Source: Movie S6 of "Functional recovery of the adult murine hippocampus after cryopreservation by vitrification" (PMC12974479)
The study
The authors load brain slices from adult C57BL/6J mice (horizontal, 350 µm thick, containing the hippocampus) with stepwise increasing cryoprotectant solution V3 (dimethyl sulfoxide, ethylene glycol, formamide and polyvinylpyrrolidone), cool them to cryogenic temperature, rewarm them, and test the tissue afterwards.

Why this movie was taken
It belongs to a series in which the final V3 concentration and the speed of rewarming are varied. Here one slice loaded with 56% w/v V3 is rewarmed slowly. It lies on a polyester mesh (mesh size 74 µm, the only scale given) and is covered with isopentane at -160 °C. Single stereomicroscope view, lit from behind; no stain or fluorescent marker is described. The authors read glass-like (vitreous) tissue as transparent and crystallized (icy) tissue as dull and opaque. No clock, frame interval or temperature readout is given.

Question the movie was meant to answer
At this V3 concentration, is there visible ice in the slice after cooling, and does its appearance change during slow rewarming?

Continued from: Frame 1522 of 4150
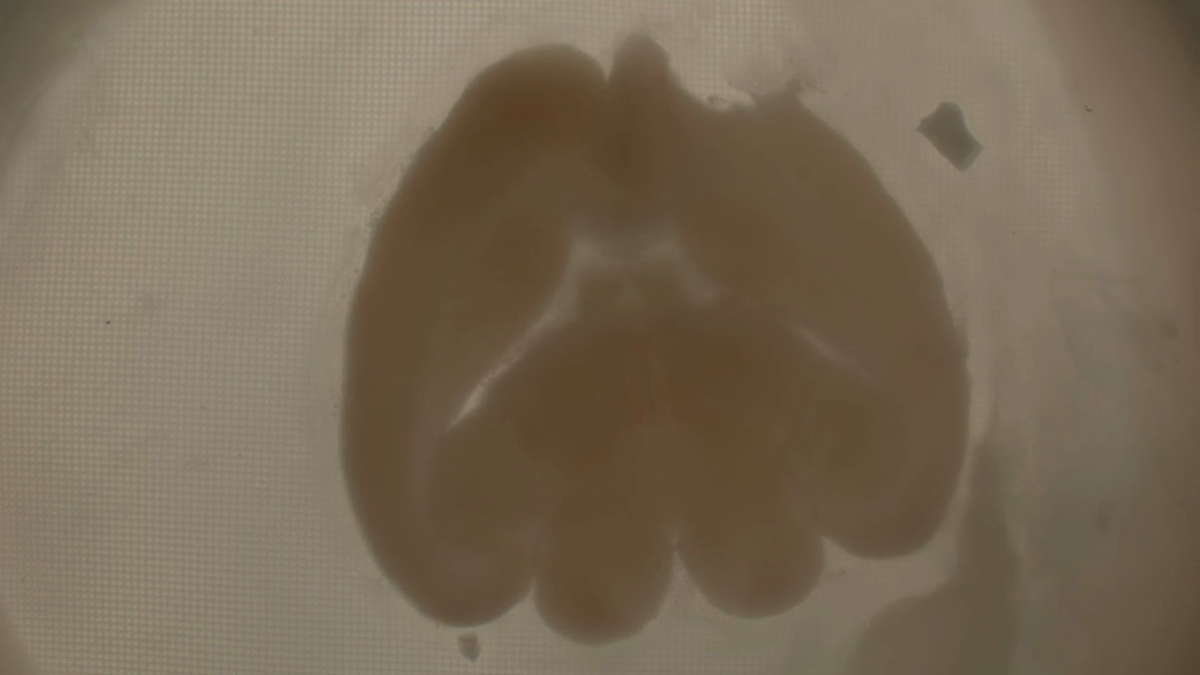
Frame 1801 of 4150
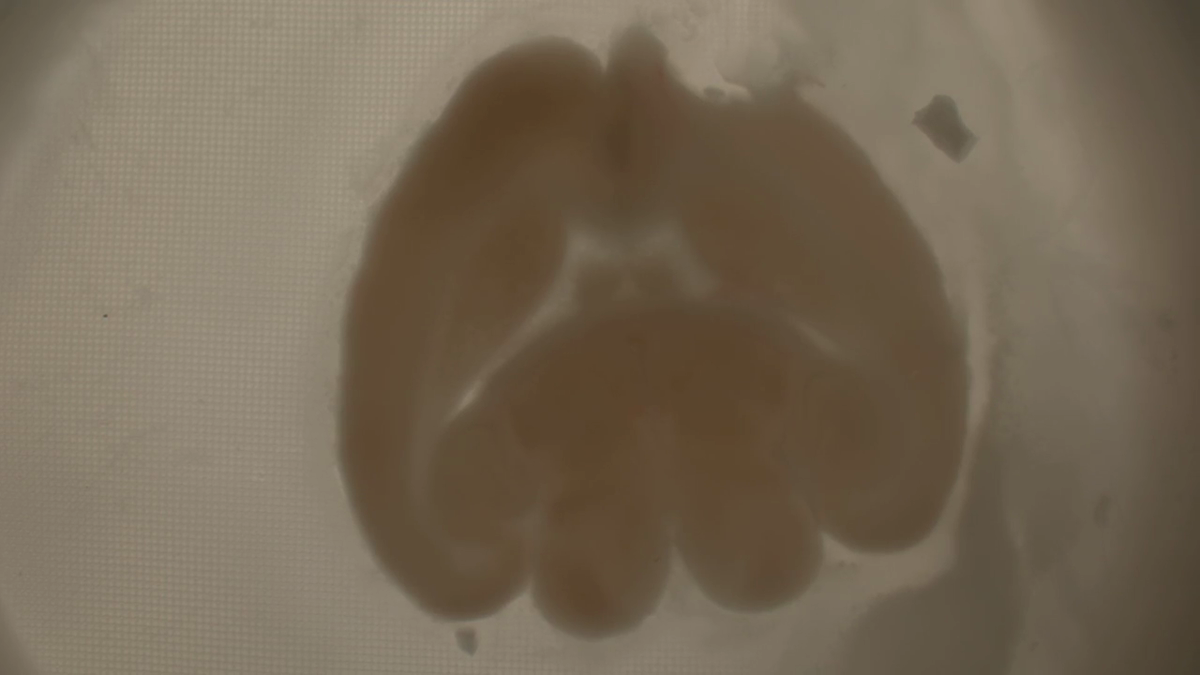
The tissue stays opaque and its ice shows no sign of melting. The darkening has nearly levelled off: the hemisphere that froze first hardly changes, while its partner's cortex and striatum darken slightly further and the thalamus becomes more evenly dark. The frontal cortex that lagged earlier still remains clearly paler than its counterpart, so it may hold less ice or coarser crystals, or be veiled by haze. Most of the crystal growth that this view can detect has probably finished. As ice takes up water, the remaining V3 becomes more concentrated and slows further growth; melting would need a higher temperature.

Paler bands now trace the ventricle borders and the curved hippocampal edge, reversing the early contrast in which fibre tracts were darker. Myelin-rich tissue holds less water, so it may form less scattering ice, although fluid along these borders could contribute.

The mesh beside the lagging hemisphere blurs and the bath there dims, probably from frost or haze. Mesh beside the other hemisphere stays readable, whereas the ventricles show none, so freezing of ventricular solution remains the better reading there. The slice outline holds, without visible cracks, but this says nothing about membrane integrity.

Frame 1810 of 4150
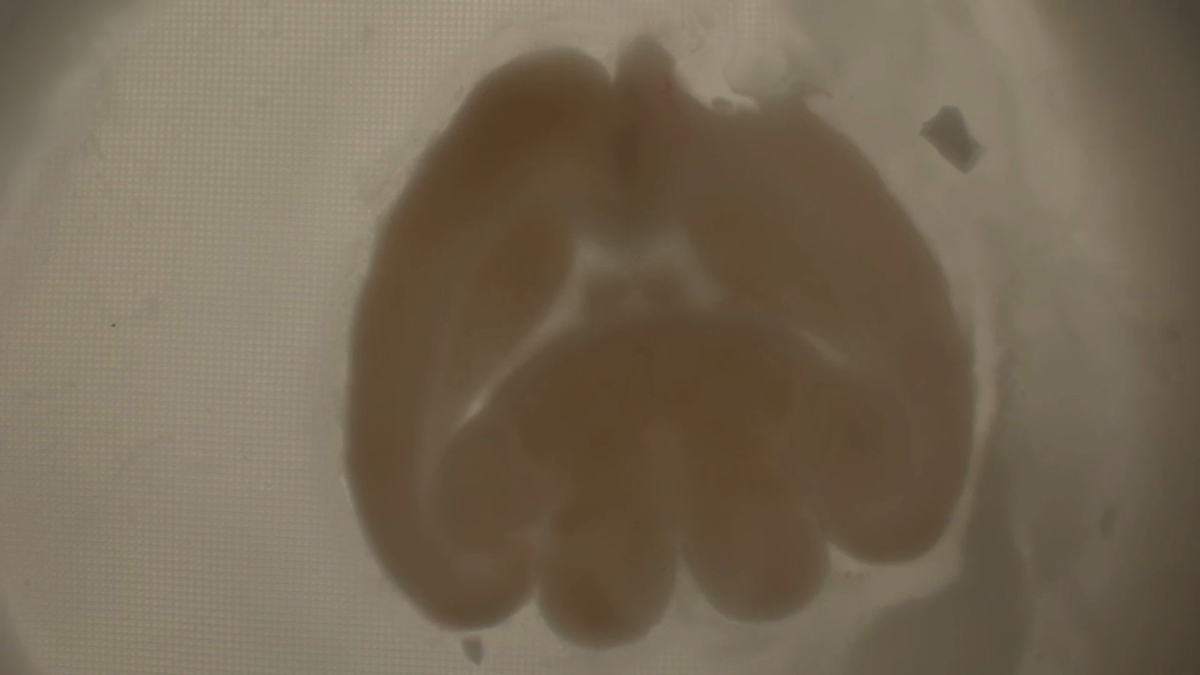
The tissue stays opaque and shows no further change in its ice. The slice, the flake and the nearby specks all shift a short way in nearly the same direction, so the dish or its support was probably nudged. The tissue did not swell, contract or flow.

The nudge gives a small test of where the contrast lies. The dark cortex, striatum and thalamus, and the paler bands along the ventricles and hippocampal edge, move with the slice and keep their shapes. This supports scattering within the tissue itself over a cloud drifting above it, as expected if ice crystals are fixed in the tissue. No region clears, so there is no sign of melting, although so short a stretch could miss slow crystal growth or rearrangement. No crack opens during the movement, but membrane damage would be invisible here.

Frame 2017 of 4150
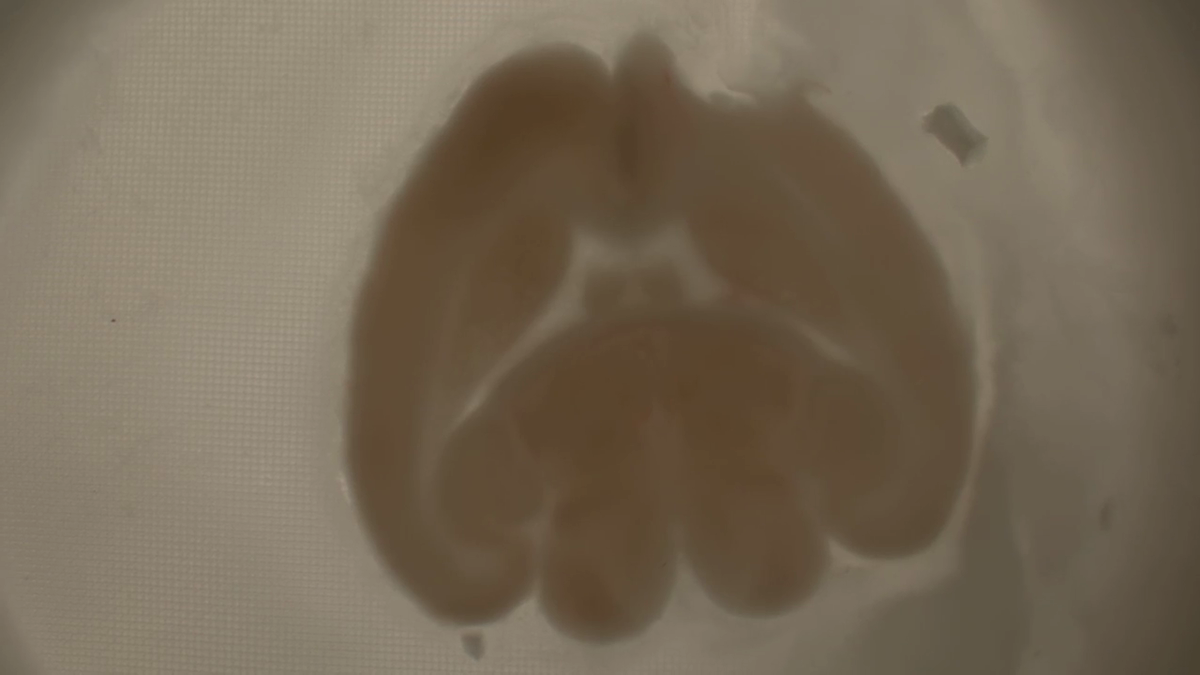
The tissue remains icy, and the hemisphere that darkened last now develops the same pattern as its partner. A pale band gradually emerges between its striatum and cortex, where the external capsule runs, and the striatal border grows clearer. Toward the front, part of the band follows a thin bright line already seen there before freezing, probably a fluid-filled cleft; the deeper part matches the capsule on the other side and fits my suggestion that myelinated tracts end up scattering less than grey matter once ice has formed. Probably the ice is still rearranging: during slow warming, small crystals can merge into fewer, larger ones, and tissues with different water content would change differently. Thinning haze over this side could also reveal the band, so local melting is not shown. The dark cortex, thalamus and midbrain do not clear.

The flake beside the cortex slowly becomes paler and loses part of its outline while staying in place. If it is frozen solution, it may be starting to soften or melt, which would fit continued warming; tilting or haze could contribute. The slice itself keeps its outline, without visible cracks.

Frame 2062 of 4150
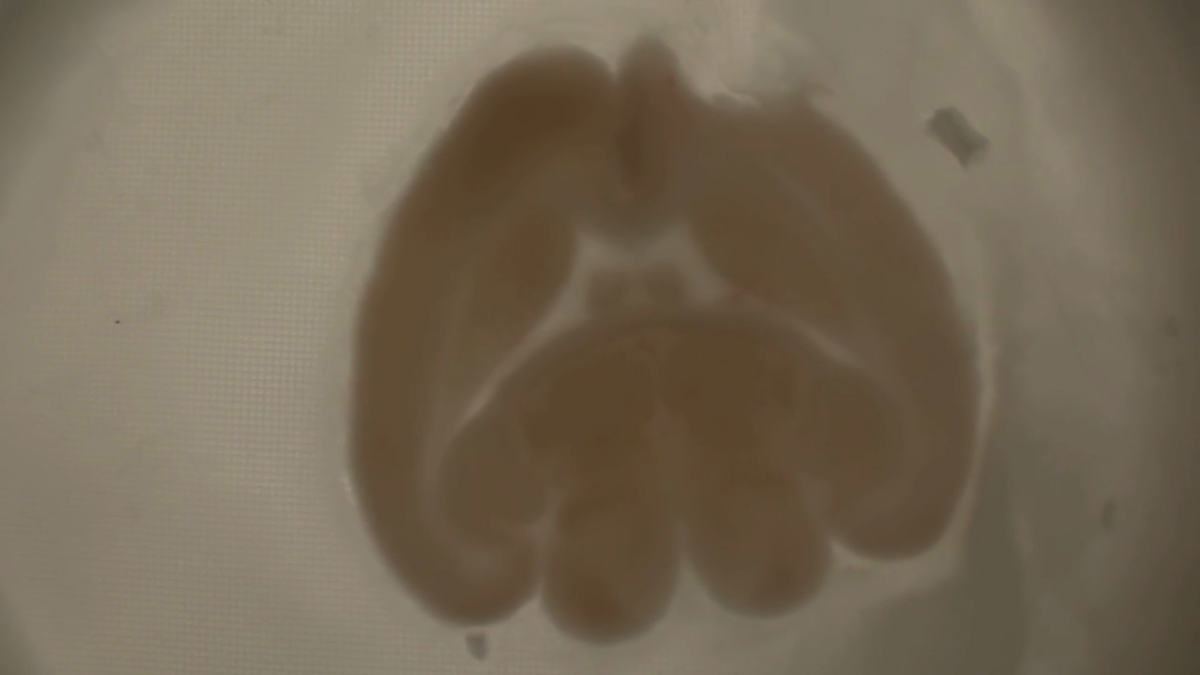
The tissue stays icy, with no sign of melting. The slice, the flake and nearby specks slide one way and back together, so the dish was probably nudged again. The cortex, striatum, thalamus and midbrain stay dark throughout, and their outlines keep their shape without cracking or flowing.

The pale external capsule in the hemisphere that froze last, and the fine pale borders within the thalamus, look slightly crisper at the end. This could continue the ice rearrangement I suggested before, but the sharpness also varies as the dish moves, so a small focus change is the safer explanation. The pale bands travel with the tissue, which again places the contrast within it or fixed to it.

The flake keeps its corners and shows no clear further loss, so this stretch does not strengthen my suggestion that it is softening. If warming continues, the tissue is probably still below the temperature at which its ice visibly melts in the concentrated V3. Membrane damage remains invisible here.

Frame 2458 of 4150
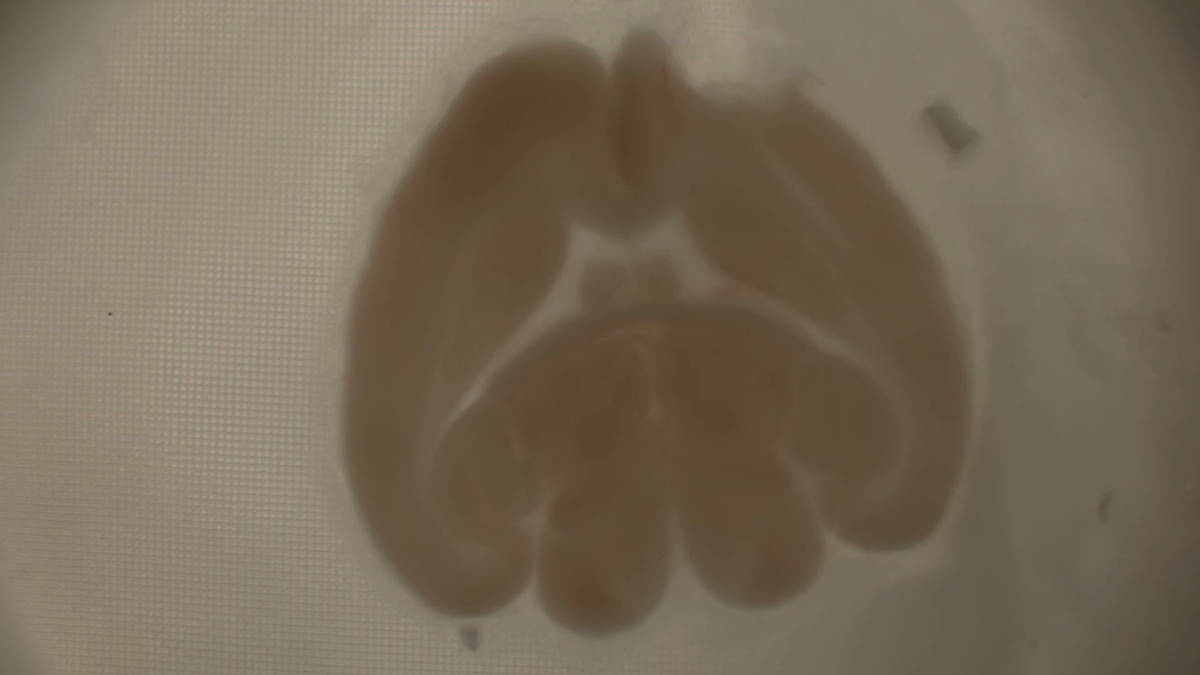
The tissue is still icy, but its scattering is probably easing slightly as the ice coarsens or just starts to melt, and the hemisphere that froze first leads. Its cortex, striatum and hippocampus gradually lighten by roughly 5-8%, while its partner's cortex hardly changes. The pale external capsules sharpen on both sides, and the thalamic midline and, late on, faint layering in one hippocampus become readable. In slowly warmed frozen solutions, large crystals grow at the expense of small ones, leaving fewer surfaces to scatter light, while rising temperature also returns some ice to the V3 liquid. Either process could unmask myelinated tracts and cell layers, and one side leading again fits that side being warmer.

The mesh beside the first-frozen hemisphere sharpens too, so thinning haze or better focus explains part of the gain, and the lightening is too small to establish melting. No clear front crosses the slice, and the mesh is still hidden in the tissue and the ventricles.

The flake looks narrower and less sharply outlined, modestly favouring softening again, though tilting remains possible. The slice keeps its shape, without visible cracks.

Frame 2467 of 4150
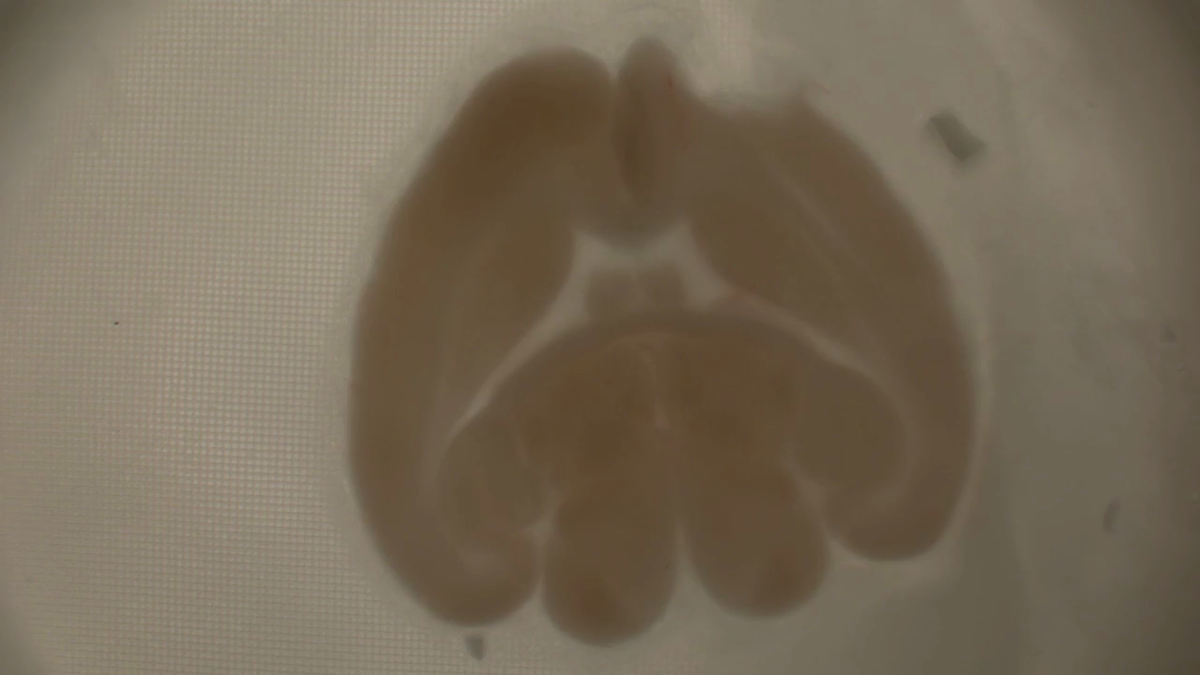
The tissue stays icy, and neither its ice nor its shape changes over these few frames. The slice, the flake and the surrounding specks shift a short way together, so the dish was probably nudged again. The cortex, striatum and thalamus remain dark, and the frontal cortex of the hemisphere that froze first is still the darkest part of its cortex, so the slight easing of scattering I described there is incomplete.

The pale external capsules and the thalamic midline travel with the tissue, while the faint hippocampal layering looks a little softer. Ice would hardly regrow so abruptly during a movement, so a small focus change or motion blur explains this better. It also means that part of the recent gain in sharpness could have been optical, leaving coarsening or early melting of the ice unproven. The flake keeps its shape, adding nothing to the case for softening, and no crack opens in the slice.

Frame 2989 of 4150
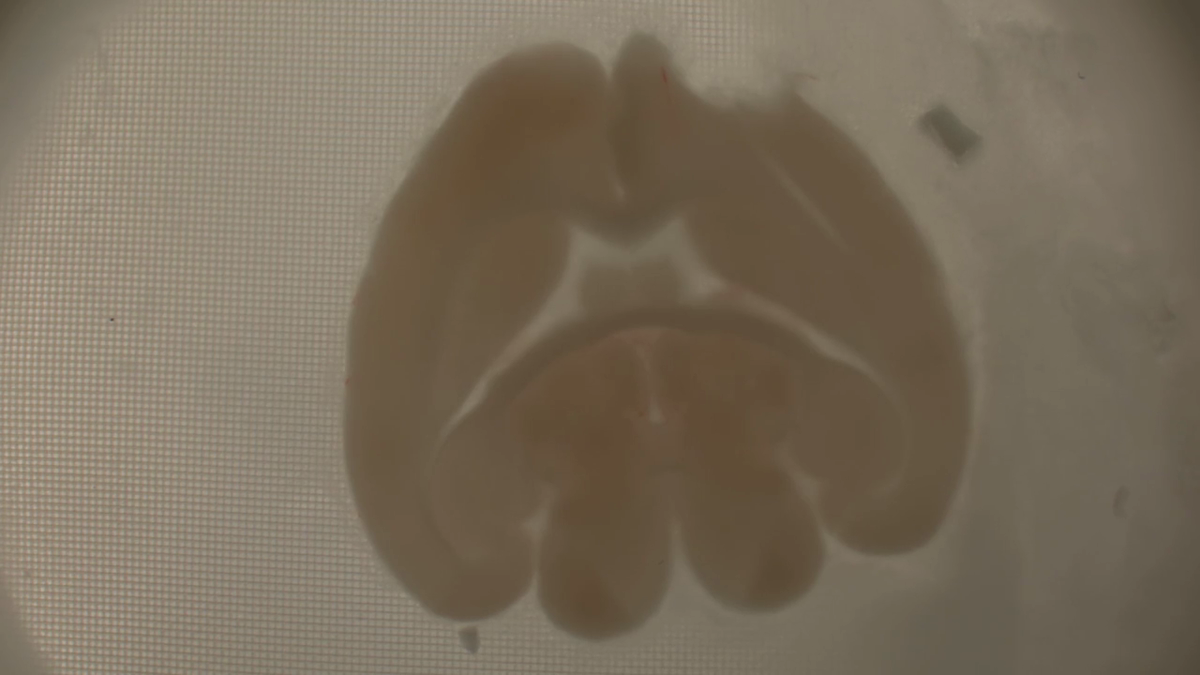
The tissue stays icy, but its ice is probably still coarsening, with early melting possible. Lightening now reaches both hemispheres, with the one that froze first still ahead in its lateral and posterior cortex and hippocampus. The warm tint fades everywhere, but the thalamus and the frontal cortex of the first-frozen side, the darkest cortex, keep more of it. Very small crystals scatter short wavelengths most, whereas larger ones scatter all wavelengths more evenly, so crystal growth could produce this shift. The frontal cortex may simply have started with the finest or densest ice.

The pale line along the hippocampal border narrows and sharpens, and the pale external capsules fade into their surroundings on both sides, leaving only the thin bright cleft beside the last-frozen one, so the difference between myelin and grey matter may be shrinking. The mesh beside the first-frozen hemisphere steadily sharpens, so clearing haze or focus contributes, but neither easily explains the regional differences.

The mesh remains unseen through the tissue and even in the ventricles, so neither has melted clear. The flake's corners look crisper again, so its earlier softening was probably optical.

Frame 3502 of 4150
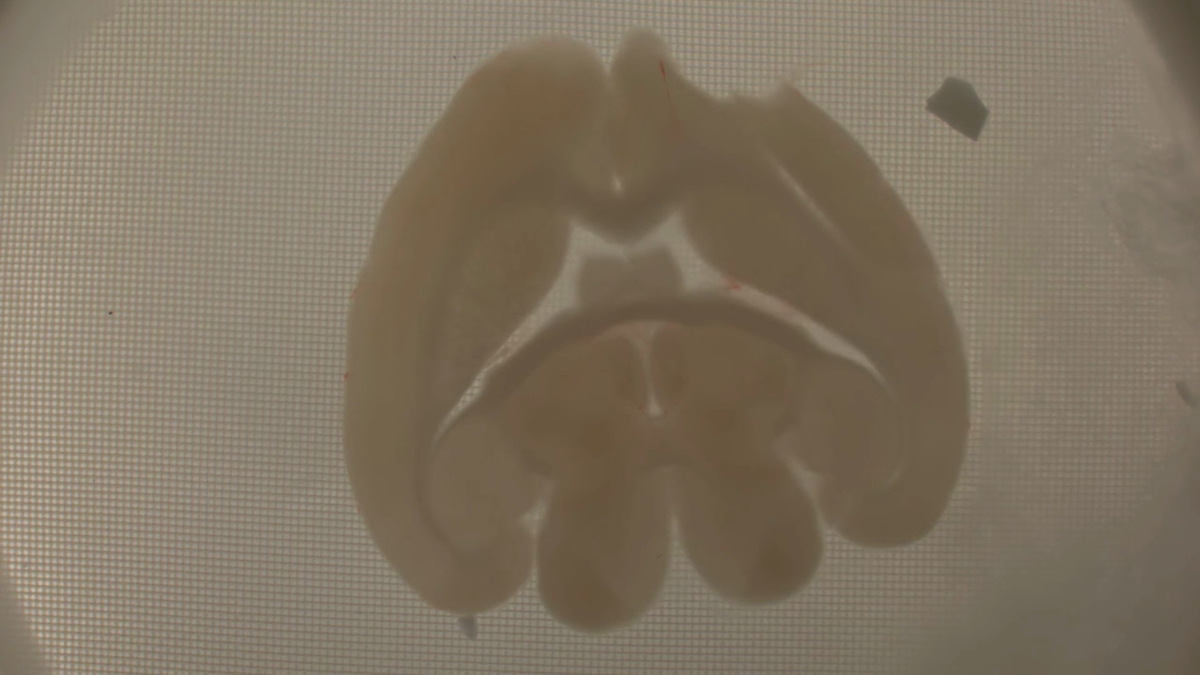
The tissue's ice is now probably melting, with the hemisphere that froze first leading. Its cortex lightens, its striatal mottling returns, and its external capsule and hippocampal border change from pale to darker than the grey matter, most clearly late on. This restores the pre-ice contrast: as ice dissolves back into the V3 liquid, grey matter loses its extra scattering and myelin again dominates. The fading of the capsules I described last time was probably the start of this reversal. The callosum near the midline darkens too, while the partner hemisphere's capsule is still indistinct beside its thin bright cleft and the thalamus and midbrain remain dull, so melting is incomplete. The mesh only begins to reappear in the ventricles.

The side that clouded first is also the first to clear. This fits that side simply warming ahead; a local lack of V3 could also bring early freezing, but it should then make the ice melt later, not sooner. Haze clears from the mesh beside the lagging hemisphere and sharpens the view, but could not by itself reverse tissue contrast.

The flake turns broad and sharp, so its earlier narrowing was tilt or blur, not melting. Returning transparency would not show that cells escaped ice damage.

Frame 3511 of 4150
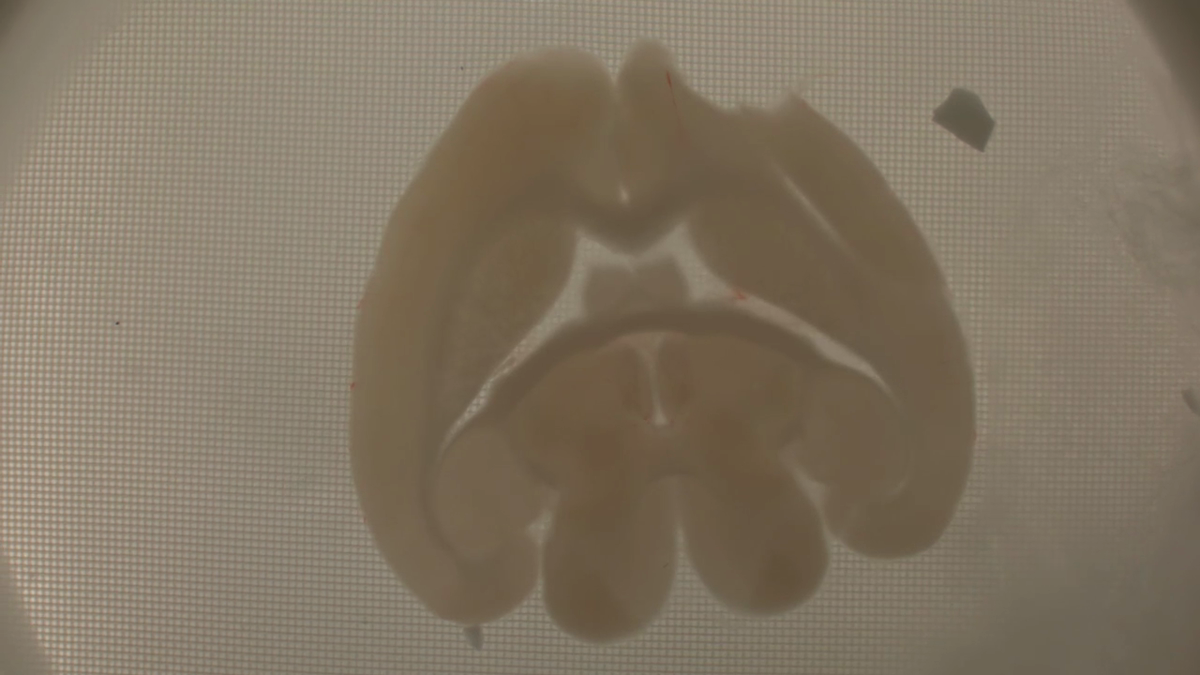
The tissue stays in its partly melted state, with no measurable progress over these few frames. The slice, the flake and the nearby debris shift a short way together, so the dish was probably nudged again; the tissue did not flow, swell or crack.

The unequal pattern survives the move. The hemisphere that froze first keeps its darker external capsule and hippocampal border, while its partner's capsule is still indistinct beside the thin bright cleft, and the thalamus and midbrain remain dull. Because this contrast travels with the tissue, it probably reflects real differences in remaining ice between the two sides, not haze or uneven lighting fixed in the view. Small differences in sharpness within the striatum and thalamus are no larger than motion or focus would produce.

Melting of ice into concentrated V3 would be expected to advance gradually with temperature, so a pause this brief does not mean it has stopped.

